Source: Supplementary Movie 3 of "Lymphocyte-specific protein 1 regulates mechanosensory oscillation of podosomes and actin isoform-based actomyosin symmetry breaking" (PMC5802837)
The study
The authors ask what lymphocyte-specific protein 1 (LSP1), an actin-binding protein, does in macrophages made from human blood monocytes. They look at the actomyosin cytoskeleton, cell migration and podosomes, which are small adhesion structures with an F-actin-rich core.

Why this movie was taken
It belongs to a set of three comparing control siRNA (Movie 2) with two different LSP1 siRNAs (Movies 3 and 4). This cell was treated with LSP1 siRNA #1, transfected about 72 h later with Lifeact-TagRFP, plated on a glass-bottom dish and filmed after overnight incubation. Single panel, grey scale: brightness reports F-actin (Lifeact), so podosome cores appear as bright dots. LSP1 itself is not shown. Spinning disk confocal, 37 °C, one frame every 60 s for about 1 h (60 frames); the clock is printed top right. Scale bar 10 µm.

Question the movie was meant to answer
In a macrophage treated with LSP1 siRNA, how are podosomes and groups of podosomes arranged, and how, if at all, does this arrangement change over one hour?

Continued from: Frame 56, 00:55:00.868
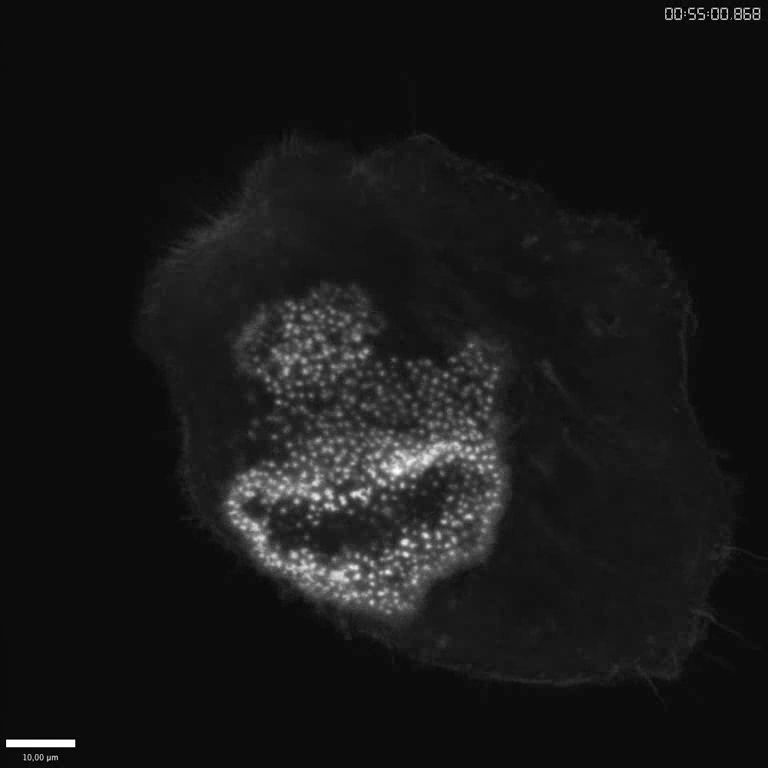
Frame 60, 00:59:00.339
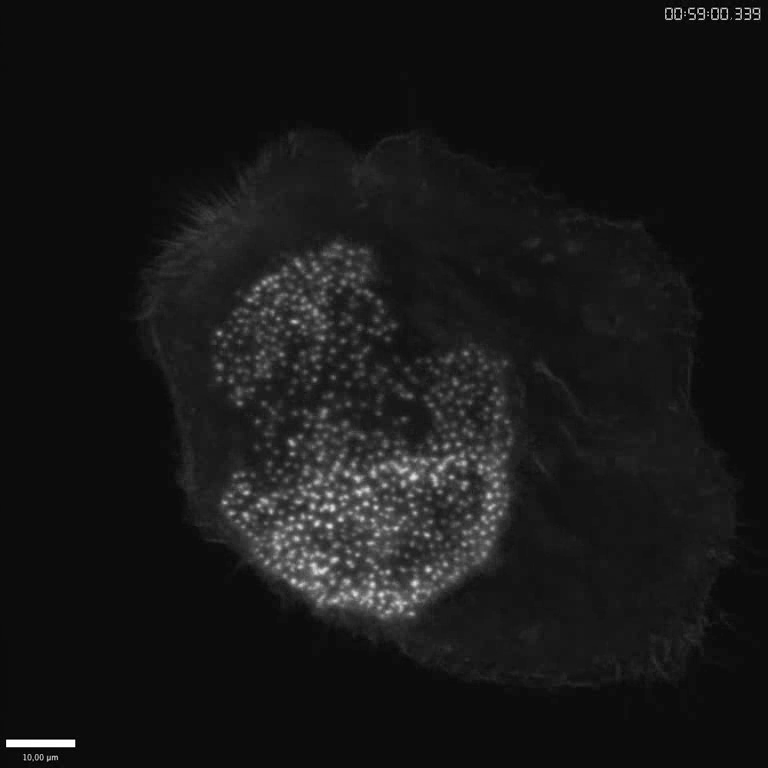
The macrophage refills the ring's large hole, partly clears it and refills it again within 4 min, while its new group spreads toward the abandoned edge. F-actin haze enters the hole from the inner flank at 56 min and becomes discrete cores by 57 min. By 58 min a smaller hole, about 8–10 µm across, opens partly within that newly filled area, and by 59 min haze and dim cores occupy it. So any refractory period must be short or local, and my earlier ideas of one should stay loose.

The crowded band loosens into separate cores, perhaps as tension or F-actin crowding eases. The new group advances about 6 µm and its haze resolves into cores, while cores behind it thin, leaving an arc: gain in front, loss behind, as before. The fringe at the former parent edge lengthens, suggesting renewed filopodial or edge activity.

Over the hour, this siRNA-treated cell keeps large podosome groups but continually rearranges them, with little whole-cell movement. Whether LSP1 loss causes this needs Movies 2 and 4.

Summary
This macrophage concentrates its podosomes, adhesions with F-actin cores, into one or two groups and keeps changing where those groups lie. It builds cores at some borders and dissolves them elsewhere, while most of its ventral surface stays nearly podosome-free. At 0 min the group is a hollow-centred field with a lobe. Until about 29 min it clears, refills and reopens holes, losing whole regions within 1–2 min (13–14 and 21–22 min). From 30 min a hazy actin front, resolving into cores, advances into mid-cell, and two groups separate by 38 min. The parent field collapses at 39–44 min and its corner retracts about 8 µm, as the daughter ring gains F-actin. The daughter ring spreads to the neighbouring flank margin by 59 min, while a new group reseeds toward the abandoned area from about 51 min; the far end of the cell never gains a group. Podosome number falls to about 310 at 25 min and 250 at 41 min and recovers each time to 500 or more. Local assembly and disassembly fit these changes better than sliding alone. Arp2/3 activity, Rho-family signalling and actomyosin tension probably drive them, but none is labelled. The cell barely translocates.

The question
In this siRNA-treated cell, podosomes form large, dense, asymmetrically placed groups, often rings, that cover only about 30% of the footprint and reorganise throughout the hour. The main group moves from one edge (0 and 20 min) through an extension into mid-cell (33 min) to an isolated ring (44 min), then to the adjacent flank (59 min), linked to a second group. The two control cells in Movie 2 instead keep podosomes over almost their whole footprint, with little redistribution: podosome density maps 20 min apart overlap by about 90%, against about 50% here. The cell in Movie 4, with the second LSP1 siRNA, resembles this one: its large group hollows, shifts and splits in two, with about 67% overlap. The comparison therefore suggests that LSP1 helps keep podosomes evenly spread and their pattern stable. It remains tentative: there are only one or two cells per condition, knockdown is not shown, and the siRNA-treated cells are larger and partly podosome-free, which itself lowers the overlap.

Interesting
1. A diffuse F-actin border precedes discrete cores (30–38 min, and again at 44 and 55–59 min). Podosomes may condense from an actin wave. Haze alone is not enough, since it flashed at 1, 3 and 5 min in the first hole and cleared each time; a control cell's centre flickers similarly. The order at the fronts is well supported; the mechanism is moderately likely. Wave-like coordination in podosome clusters is known from dendritic cells (PMC10202956). Test it with TIRF every 1–2 s, Arp2/3 and vinculin markers, and acute CK-666.

2. Fused, bright bands form beside holes (20, 33 and 44 min) and later loosen, and the ring brightens as its parent fades (39–44 min). The bands could be contractile crowding, core splitting or a second assembly wave; the brightening could reflect a shared actin pool. The recurrence is clear; the cause is uncertain. Image myosin IIA with faster core tracking, photoconvert actin to separate sliding from new assembly and follow released actin, and add a ROCK inhibitor or blebbistatin.

3. The edge over the parent field follows its podosomes: it pulls in to an actin-lined arc after marginal cores dissolve (14–17 min), bulges about 8 µm as the field rebuilds (25–38 min), and retracts as it collapses (41–44 min). It later grows a fine fringe as podosomes return nearby (55–59 min). Podosomes may resist cortical tension and influence edge activity. I hold this moderately, since loss and retraction coincide twice but causality is untested. Dissolve podosomes locally with light-controlled RhoA and measure edge movement and traction.

